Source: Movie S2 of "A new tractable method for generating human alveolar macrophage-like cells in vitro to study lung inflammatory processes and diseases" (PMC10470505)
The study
The authors culture human blood monocytes for 6 days with a lung surfactant preparation (Infasurf) and the cytokines GM-CSF, TGF-β and IL-10 to make alveolar macrophage-like (AML) cells, and compare them with untreated monocyte-derived macrophages (MDM) and freshly obtained human alveolar macrophages (HAM).

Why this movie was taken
It is one of four matching movies of infected MDM, AML cells, HAM and Vero E6 cells; this one shows AML cells. They were infected with a replication-competent recombinant SARS-CoV-2 carrying mCherry and nanoluciferase reporter genes. Red is mCherry expressed from the virus; the grey image appears to be transmitted light and shows all cells. Single panel, Cytation 5 live imaging. The printed clock (h:min:s) runs from 0:00:00 to 84:00:02; the caption gives "0/4-84h post-infection", so the exact delay between infection and clock zero is unclear. The paper used MOI 1 and 10; which one is shown is not stated. Scale bar 200 µm.

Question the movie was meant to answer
How does the viral mCherry signal in AML cells behave over several days after infection, in how many cells and where?

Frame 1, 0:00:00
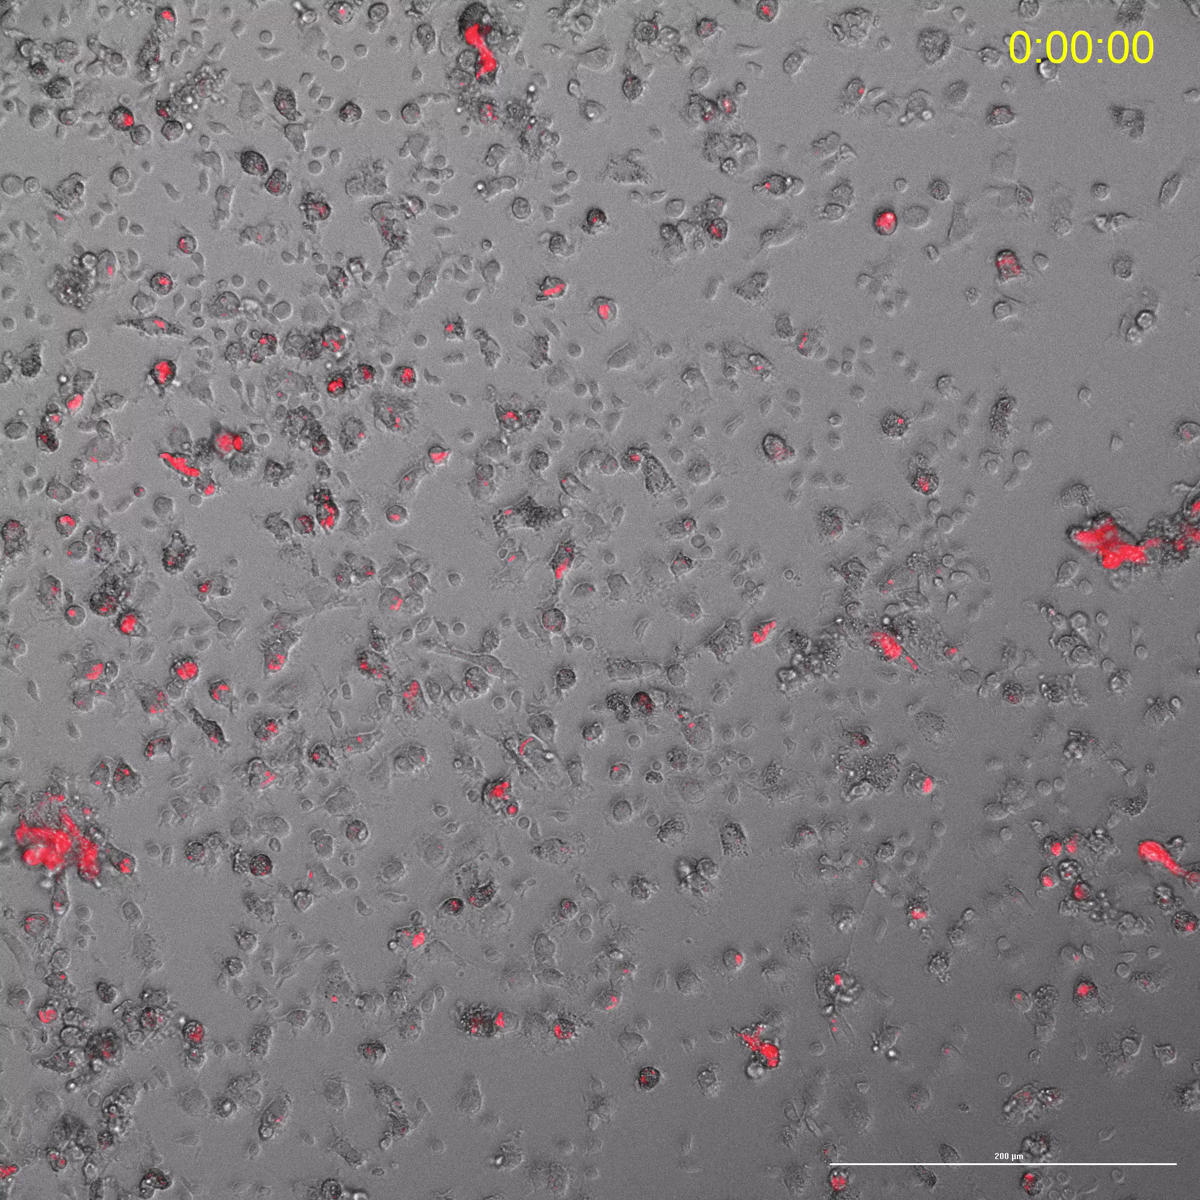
These are human blood monocytes that surfactant, GM-CSF, TGF-β and IL-10 have steered toward an alveolar macrophage-like state. In the lung, such cells patrol the air spaces, engulfing particles and microbes and breaking down used surfactant. SARS-CoV-2 can enter cells by receptor-mediated fusion or be swallowed by a macrophage. If its RNA genome is then released, translated and copied, the virus makes mCherry. The experiment asks whether these cells let that programme continue and spread, or contain it.

The culture is mixed at clock zero: dark, granular macrophages, some rounded and some elongated, lie among many smaller, smoother cells. The granularity probably reflects vesicles and ingested surfactant lipid. A substantial minority of cells already carry mCherry-channel signal, mostly in the granular cells and as compact patches rather than throughout the cytoplasm. A few clumps are far brighter.

If infection was only about four hours ago, this could be early viral expression, but newly made free mCherry should spread through the cytosol. The patchy pattern also fits mCherry or infected-cell debris taken up from the inoculum into phagosomes, or autofluorescence of stored material. One frame cannot separate these; growth, spread to new cells or fading will help.

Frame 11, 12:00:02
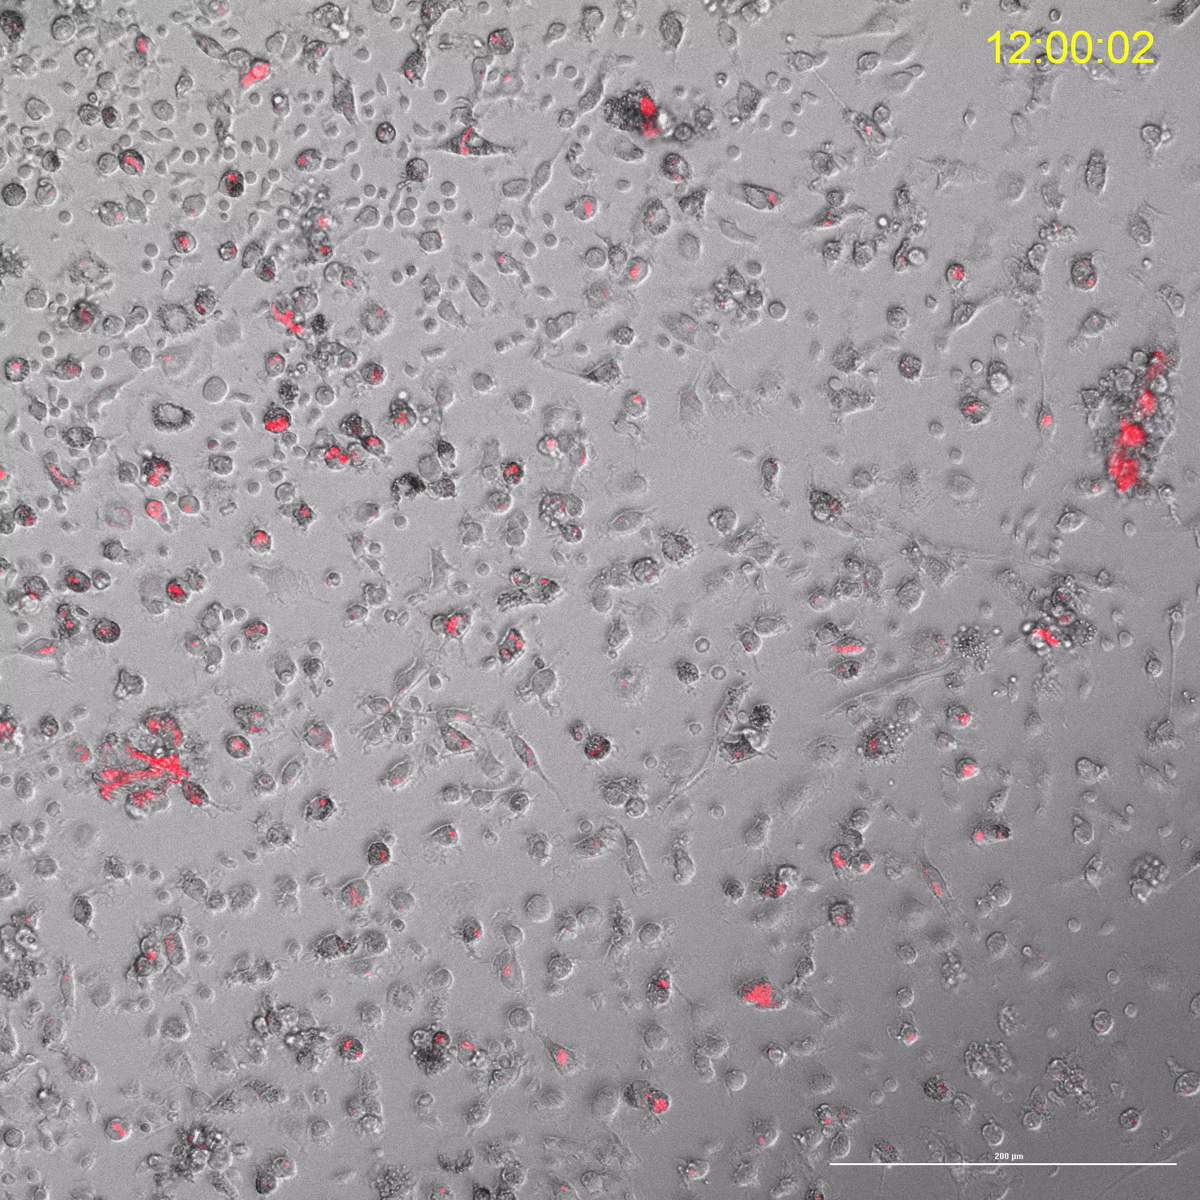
The AML cells show no sign of a spreading infection over these twelve hours. mCherry signal remains in a similar minority of cells, still mostly as compact patches in granular macrophages, and no new zone of positive cells surrounds the bright clumps. On its own this proves little: in the paper's matching Vero movie the virus also gains only a few cells by this clock time, from three to about eight. What already differs is where the reporter sits, because positive Vero cells are filled with mCherry to their edges, whereas here it stays in patches. That fits material in compartments better than a cytosol making free mCherry. A balance between new expression and loss remains possible, because single cells cannot be followed across this gap, and a small drop in signal cannot be judged because the clock-zero image is darker overall.

The macrophages are alive and active: more are spindle-shaped with long processes, some carrying signal, so positive cells are not simply dying. The large bright clumps have changed shape, one into branching strands, probably as their cells crawl and rearrange.

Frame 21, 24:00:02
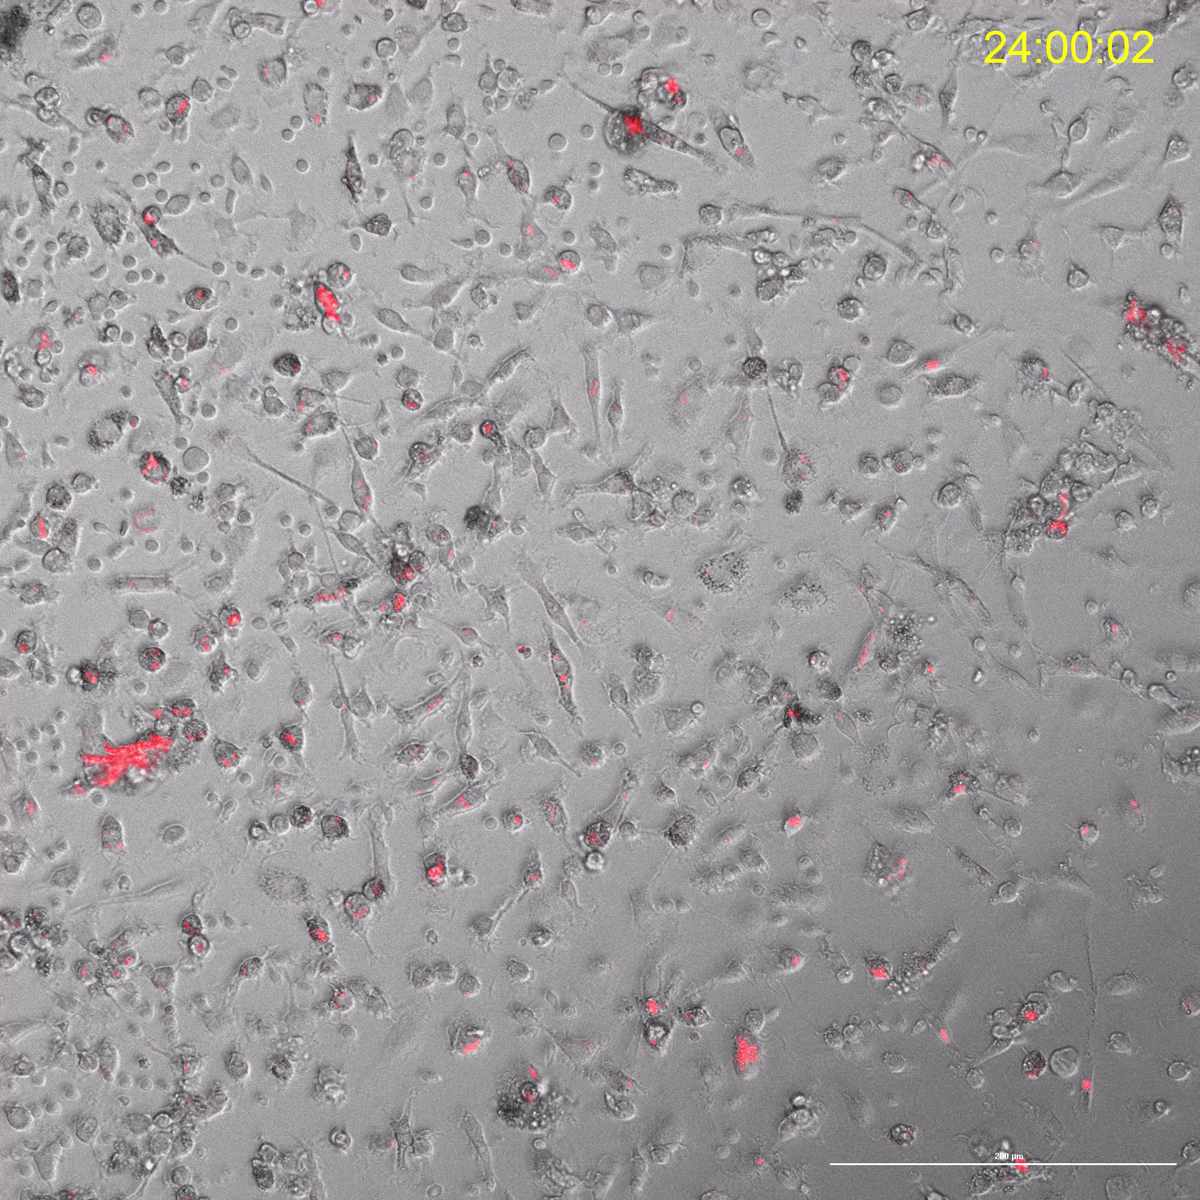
A full day on the clock has now passed, and the virus still has not spread through the AML culture. mCherry signal marks a similar minority of cells, and many patches in the granular macrophages look smaller or fainter; the clump near the right edge has also lost much of its labelled area. This is now a telling absence: in the paper's matching Vero movie the labelled area grows about 13-fold over the same twelve hours and fills neighbouring cells. Blocked or very limited replication therefore gains support, although slow loss could be masking some new expression.

Many more macrophages have become spindle-shaped, with processes reaching past several neighbours, so the cells are adhering, polarising and remodelling their cytoskeleton. Without an uninfected culture this cannot be credited to the virus. In several elongated cells the signal forms short streaks or spots along the cell's long axis while the rest of the cytoplasm stays dark. Vesicles carried on microtubules would probably look like this, whereas free mCherry should fill the cell. The largest bright aggregate has drawn its branching strands into a denser mass without lighting up a surrounding ring of cells.

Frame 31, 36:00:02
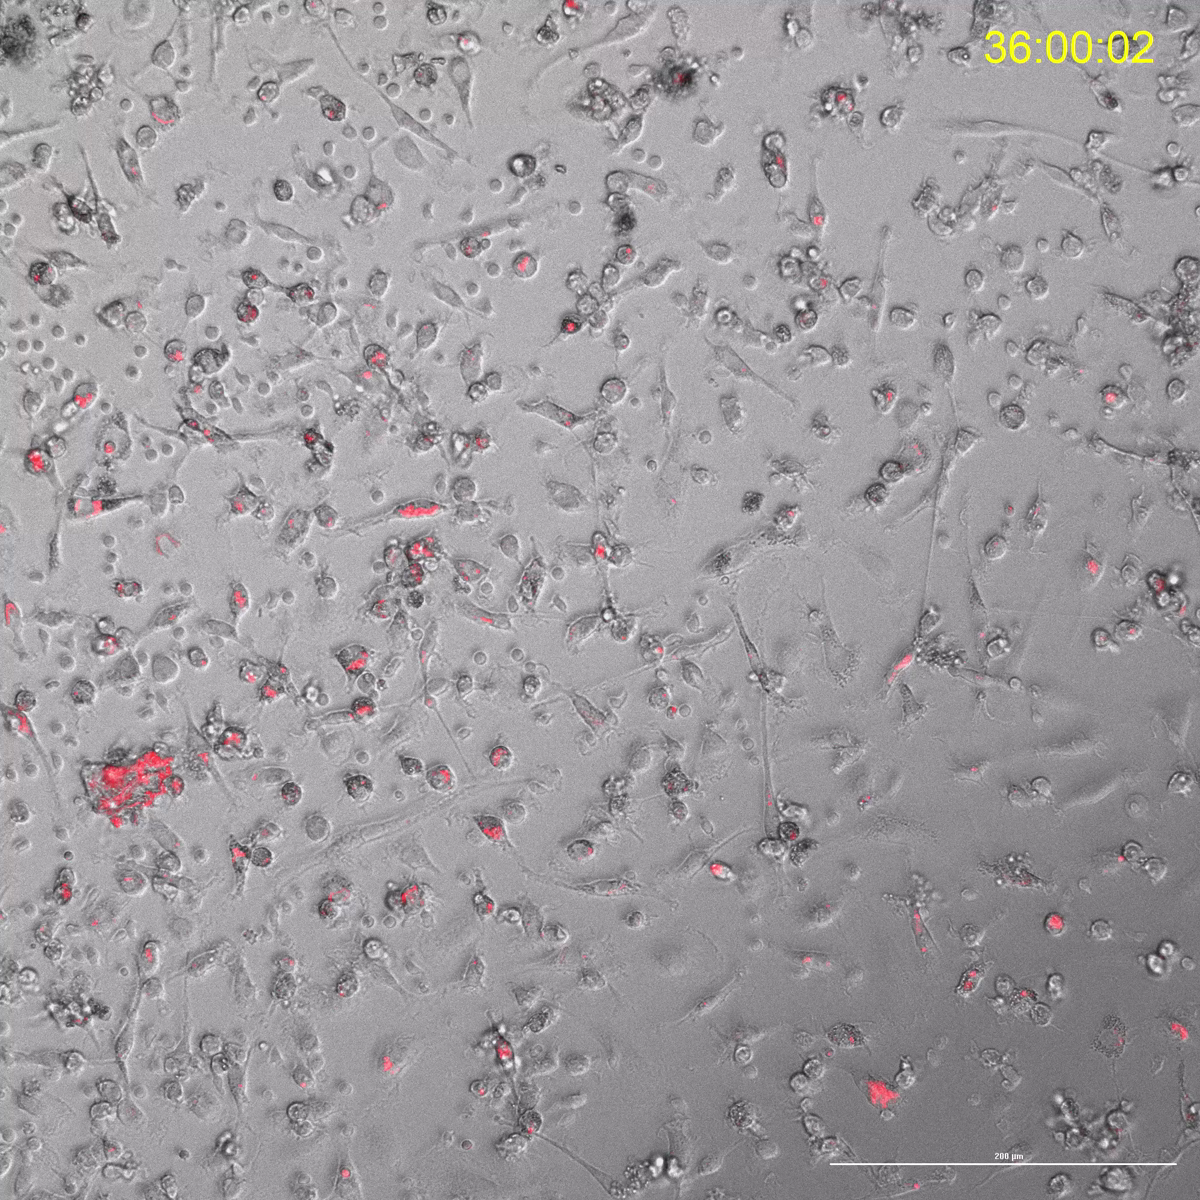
The AML culture still contains the virus at 36 hours: mCherry signal has not spread, and over this interval it has declined in places. A granular clump that carried strong patches near the right edge now shows almost none, if it is the same group of cells, but the edge of the field cuts through it, so its labelled part may simply have moved out of view. Strongly labelled macrophages are also fewer across that half of the field, although about as many cells there still carry some signal. Patches have therefore weakened more than positive cells have vanished. Degradation in lysosomes, or bright cells crawling away or detaching, could explain this.

The loss is not uniform. One spindle-shaped macrophage has bright signal along much of its cell body, and a cluster of granular cells beside it carries bright patches too, so renewed expression or concentration of engulfed material in a few cells remains possible. Most cells around them carry little signal.

The largest aggregate is now more compact and its signal is broken into patches, with granular macrophages pressed against its edge. They may be taking it apart by phagocytosis, though uptake itself is not visible. Many macrophages remain elongated with long processes, so widespread cell killing is not evident.

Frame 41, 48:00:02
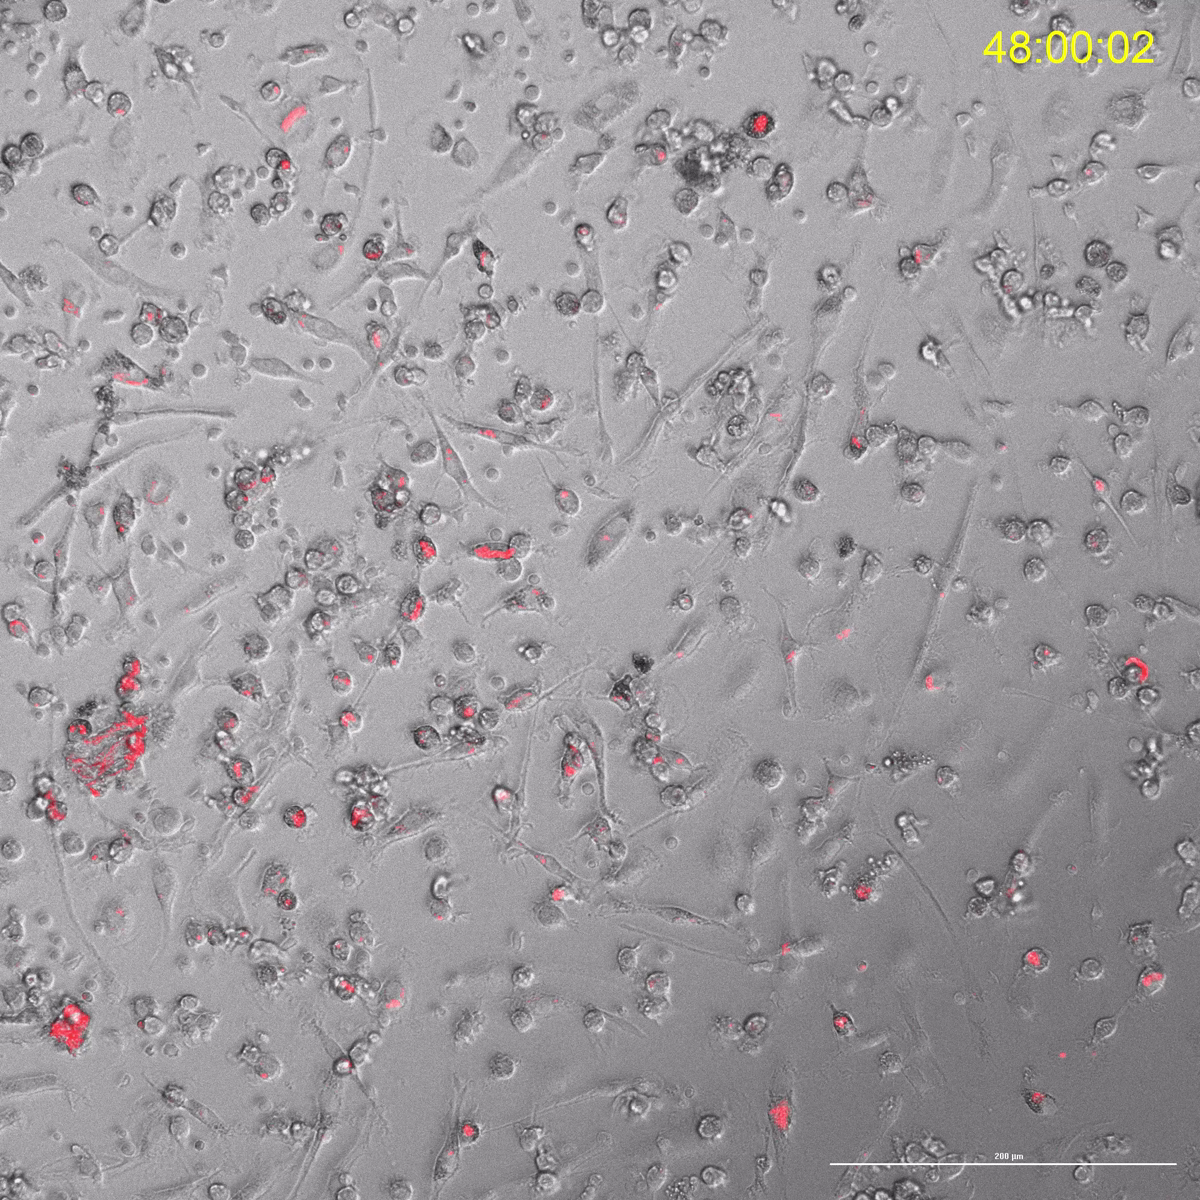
The AML cells still hold the infection without visible spread at 48 hours: mCherry signal remains in scattered cells, and labelled patches are now about a fifth fewer than at 12 hours. A few bright macrophages sit in the sparser right half, but strongly labelled cells there have barely recovered from the drop at 36 hours, so cells moving back in has not restored the loss. Slow degradation, loss of labelled cells or movement out of the field could each account for it.

The largest aggregate is loosening, with its signal drawn into strands and separate bright, cell-sized bodies at its edge. Macrophages there may be carrying labelled material away, or labelled cells may be crawling out. A second bright clump has appeared further along the same side, too isolated to trace its origin.

What is probably the bright spindle-shaped macrophage from 36 hours is now shorter and still strongly labelled, while the rounded cells touching it stay largely dark. That argues against efficient transfer to neighbours, although expression confined to a few cells remains possible. Many macrophages keep long processes, so the population is still largely viable.

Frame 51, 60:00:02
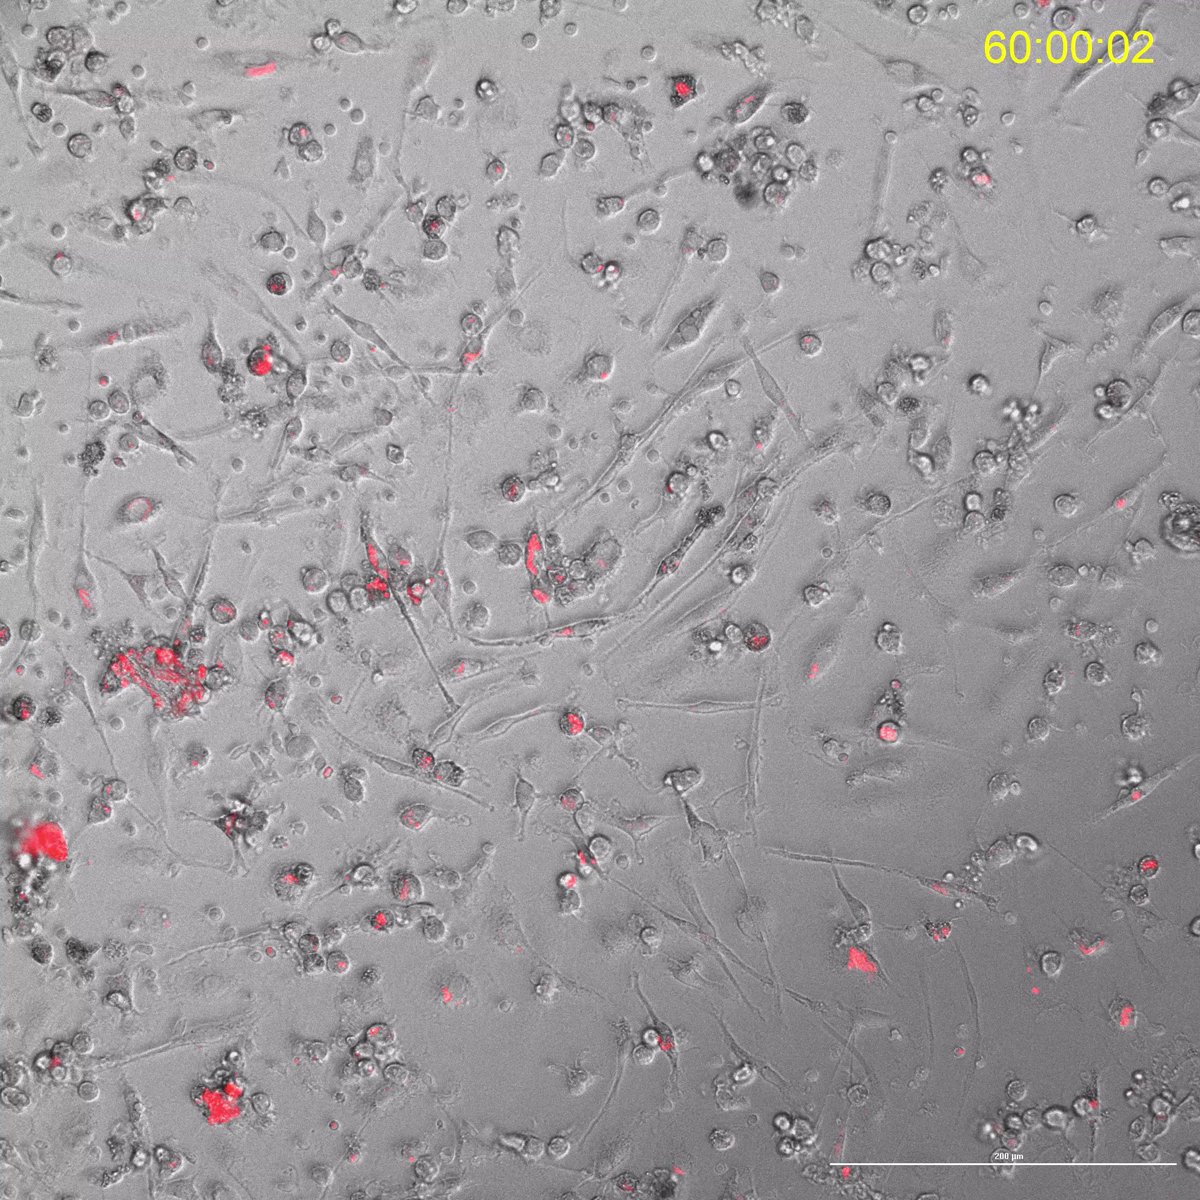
The AML cells still show no spreading infection at 60 hours: mCherry signal stays in scattered cells, mostly as compact patches. One oval macrophage carries it as an arc, almost a ring, around a smooth centre about 14 µm across, probably the nucleus or a large vacuole. What is probably the same cell has shown a faint, broken ring close to this spot at every time point since 12 hours. Such a long-lived, confined pattern fits material held in or pushed around a compartment better than free mCherry filling the cell, although autofluorescence is not excluded.

The largest aggregate keeps its size and its labelled strands, so the loosening I described at 48 hours was not steady dismantling. A third very bright clump now lies by the left edge, out of focus and so probably raised off the dish. Macrophages may have gathered there, or loose material may have drifted in; neither would require new replication.

In the centre, elongated macrophages now lie in long, nearly parallel arrays, mostly with little or no signal. They remain attached and are still reorganising, with no sign of widespread killing.

